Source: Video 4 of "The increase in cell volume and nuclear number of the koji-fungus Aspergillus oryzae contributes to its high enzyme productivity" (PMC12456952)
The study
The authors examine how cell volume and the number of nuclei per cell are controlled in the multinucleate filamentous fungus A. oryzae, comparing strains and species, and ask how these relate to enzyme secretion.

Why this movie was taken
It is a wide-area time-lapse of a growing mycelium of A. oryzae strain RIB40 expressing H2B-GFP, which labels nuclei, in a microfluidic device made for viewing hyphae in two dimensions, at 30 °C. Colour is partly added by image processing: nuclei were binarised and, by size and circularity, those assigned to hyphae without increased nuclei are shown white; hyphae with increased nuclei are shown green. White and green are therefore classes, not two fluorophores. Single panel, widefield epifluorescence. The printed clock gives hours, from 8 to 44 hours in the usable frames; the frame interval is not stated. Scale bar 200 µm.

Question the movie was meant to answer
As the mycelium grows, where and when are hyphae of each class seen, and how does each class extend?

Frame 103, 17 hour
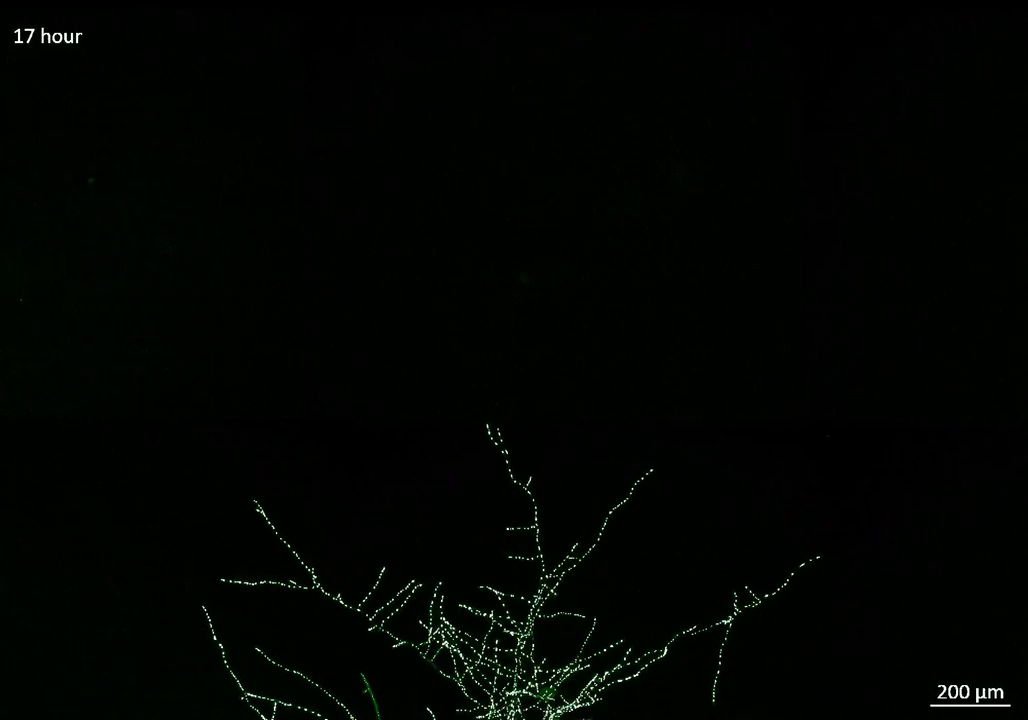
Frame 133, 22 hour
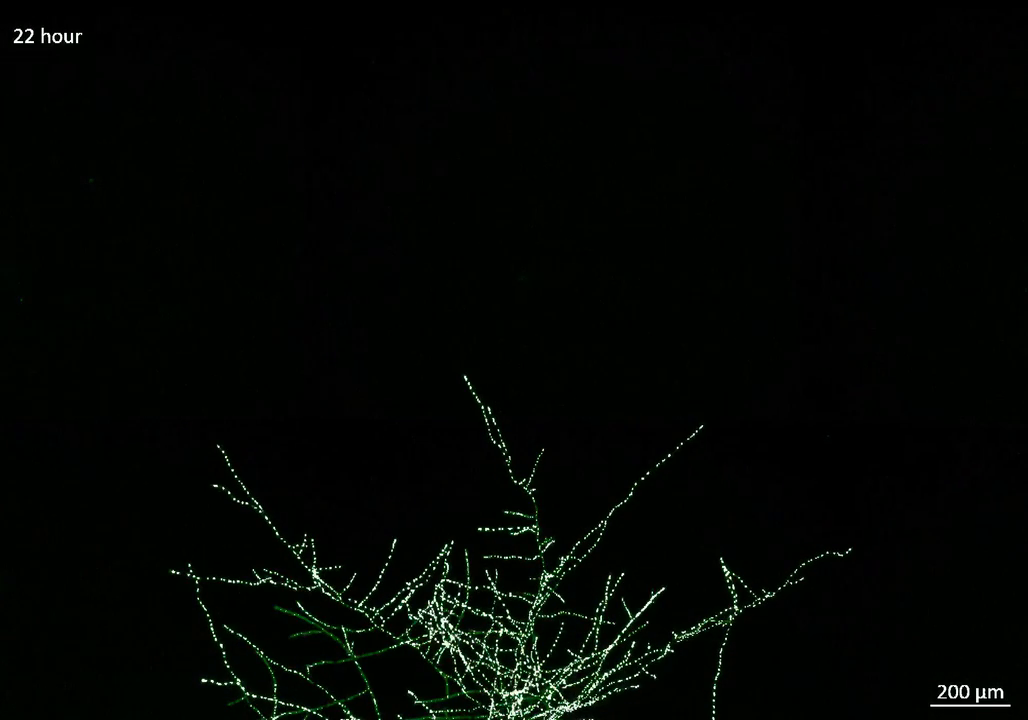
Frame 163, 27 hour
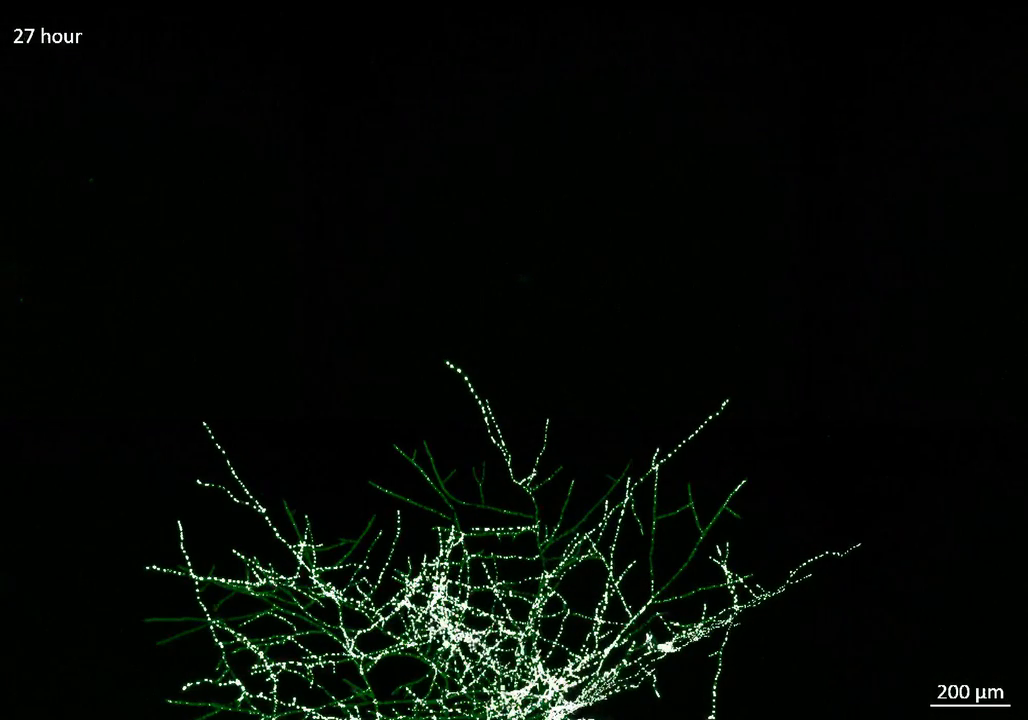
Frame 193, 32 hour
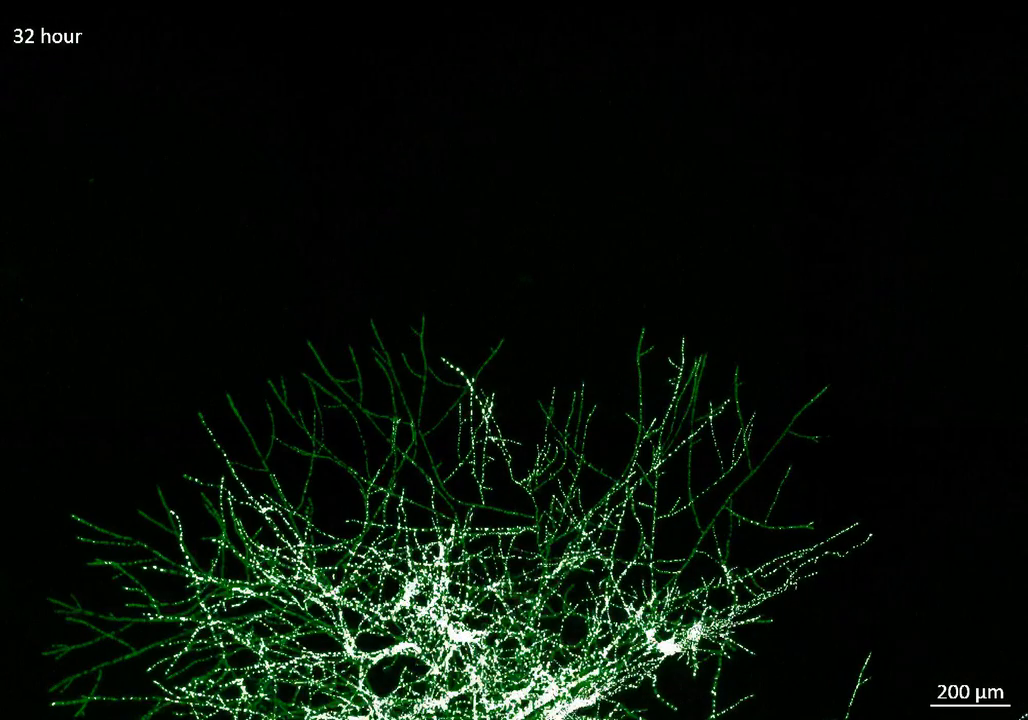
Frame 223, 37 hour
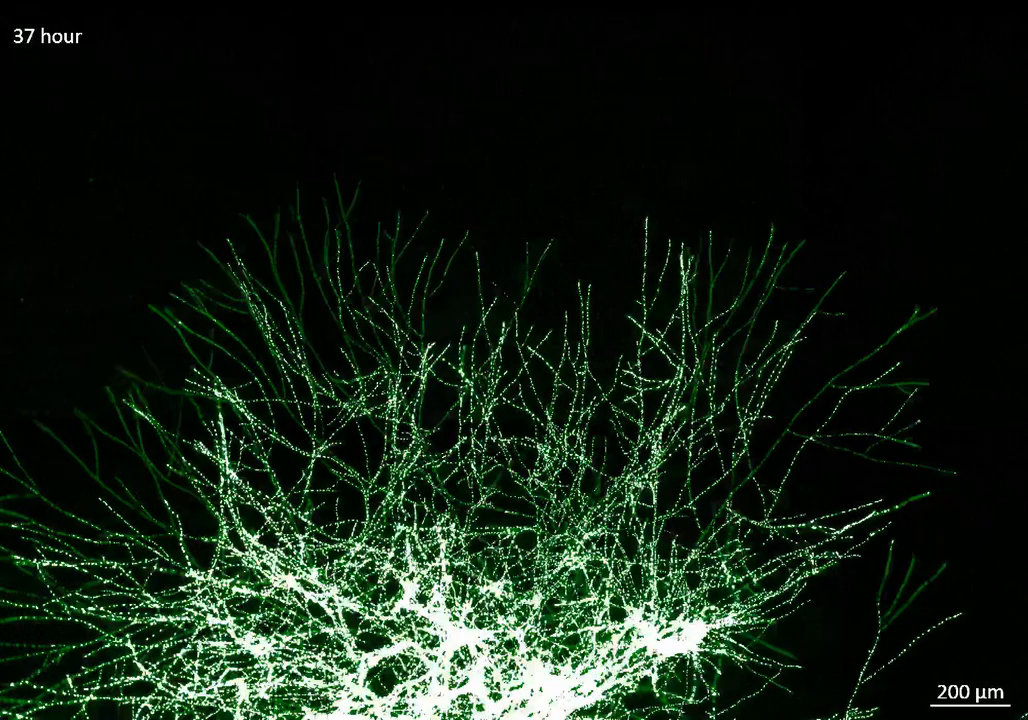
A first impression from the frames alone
Adjacent laterals of one ordinary parent take opposite fates within about two hours. Seen: a short lateral drawn as ordinary through 22 h reads as increased-nuclei at 23 h and then extends and branches quickly. Other laterals nearby follow, while a longer, older lateral between two of them stays a bright single-file row and barely lengthens. Parent and local surroundings are shared, so position and medium alone do not set the fate. Inference: the switch may be made per branch or compartment, for example by septal plugging, by branch width at emergence, or by a local burst of nuclear division.

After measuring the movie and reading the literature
Neighbouring branches differ; sudden switch not shown
On one thin koji-mould filament some side branches become fast-growing hyphae drawn as nucleus-rich while two older neighbours stay thin and nearly stop, but the sudden change of type near 23 h cannot be trusted, because the branches differ in age by about five hours and the movie's colour label is unreliable on short or crowded hyphae.

A young koji-mould colony is first a set of thin hyphae with nuclei in single file. Later it makes thick, nucleus-packed hyphae that take over the edge. The first reader saw neighbouring laterals of one thin leader go opposite ways and suggested that an ordinary lateral switches near 23 h.

What did not hold comes first. Birth width cannot be measured at 2.5 um per pixel. The compared siblings were born about five hours apart: the two that stay thin at 14 h, the three that turn green at 18-20 h, so age alone would explain all five on this stretch. My own alternative, that thick branches are crowded as soon as they can be measured, was tested by a jittered census: 5 of 6 green-fated laterals lacked deep gaps, against 1 of 8 that stayed white (p = 0.03). Restricted to laterals born at similar times it was not significant (p = 0.17). Choices were by hand and not blind.

The different outcomes are real. The upper lateral grows from 13 to 71 px between 20 and 24 h, turns green and branches; the older lateral beside it, after 15-20 um/h, falls to about 5 um/h or less. The upper lateral grows from a nub on the leader, so it is not a crossing hypha.

The switch is not shown. This lateral is already a gap-free bar at 20 h, and the label is unreliable: a packed hypha is drawn 96% white, and a thin leader segment turns mostly green. White at 22 h therefore does not mean ordinary.

Could the branch itself, not only age, matter? Two pieces of evidence suggest so, neither clean. On the left leader three laterals appear in one hour, two beaded and one packed, but the packed one runs into a crossing. In Video 2 a thin parent makes one thick lateral and later two thin ones, which may be fusion bridges. Both thick laterals in Videos 2 and 3 are wide while short, although the first bulge in Video 2 holds one nucleus and fills within about an hour. Commitment at or soon after emergence, with age shifting the odds, is my best reading (65%). Septal plugging is untested.

The source already reports thick branches from thin parents, plots more nuclei in thick branches from time zero, and models the decision at the branch site. What remains is small: sibling timing on one parent, and the near-stop of four of four thin leader tips, in one colony.

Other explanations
1. A real switch of an ordinary lateral at 22-23 h: about 15%. For: mask change; R1b and some stubs show gaps when short and later turn green. Against: L1 is gap-free at 20 h; the label also changes on a thin leader segment and a known thick hypha.

2. Colony age alone sets fate (early laterals thin, late ones thick): about 20%. For: all 5 laterals on the key stretch fit it (2 at 14 h thin, 3 at 18-20 h thick). Against: left-leader same-hour set (2 thin, 1 packed, identity caveat) and Video 2 with the reverse order (possible fusion bridges). Age probably shifts the odds even if it is not the rule.

3. Septal plugging or compartment isolation: not testable; no septum label or plugging readout in Video 4. It is a possible cause underneath the other readings, not excluded.

4. Crossing hyphae: under 5% for L1, a nub on the leader at 18-19 h that lengthens outward.

5. Pure display artefact with no difference between hyphae: under 5%; extension and branching differ too.

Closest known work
Nearest: PMC12456952, the source (opened). Same: thick branch from a thin parent, nuclear filling at the branch site, per-branch model. Left as new: only sibling timing on one thin parent and the near-stop of thin tips.
PMC7275602 (opened, passages): class III hyphae and width increase from 24 to 72 h in A. oryzae; population counts, no branch lineage.
PMC6972715 (opened, passages): neighbouring A. oryzae and A. niger hyphae differ in activity and growth, maintained by Woronin-body closure; not siblings, not nuclear number.
PMC5519613, PMC7138781, PMC3245611 (search abstracts only): self-sustaining apical compartments; RNA differences between neighbouring hyphae.

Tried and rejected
FWHM width at birth: unresolved. White/green as a trusted class: rejected on 2 counterexamples. My first wording, that thick branches are dense from the start as a rule: narrowed after the jittered census gave 5 of 6 against 1 of 8 and p = 0.17 for contemporaneous laterals. LL5 as a clean same-hour control: downgraded after re-inspection of the crossing. Video 2 thin laterals as clean counterexamples to an age rule: downgraded because they run to the thick hypha. Splice or threshold jump at 22-23 h: not seen; abrupt drops in white area are at frames 103 and 181. Discarded: L3 length after 23 h, L1 beyond its 88 px path end, right and left leader tips after about 32 h. Search for a juvenile-to-mature hypha transition in Neurospora: nothing matching found.

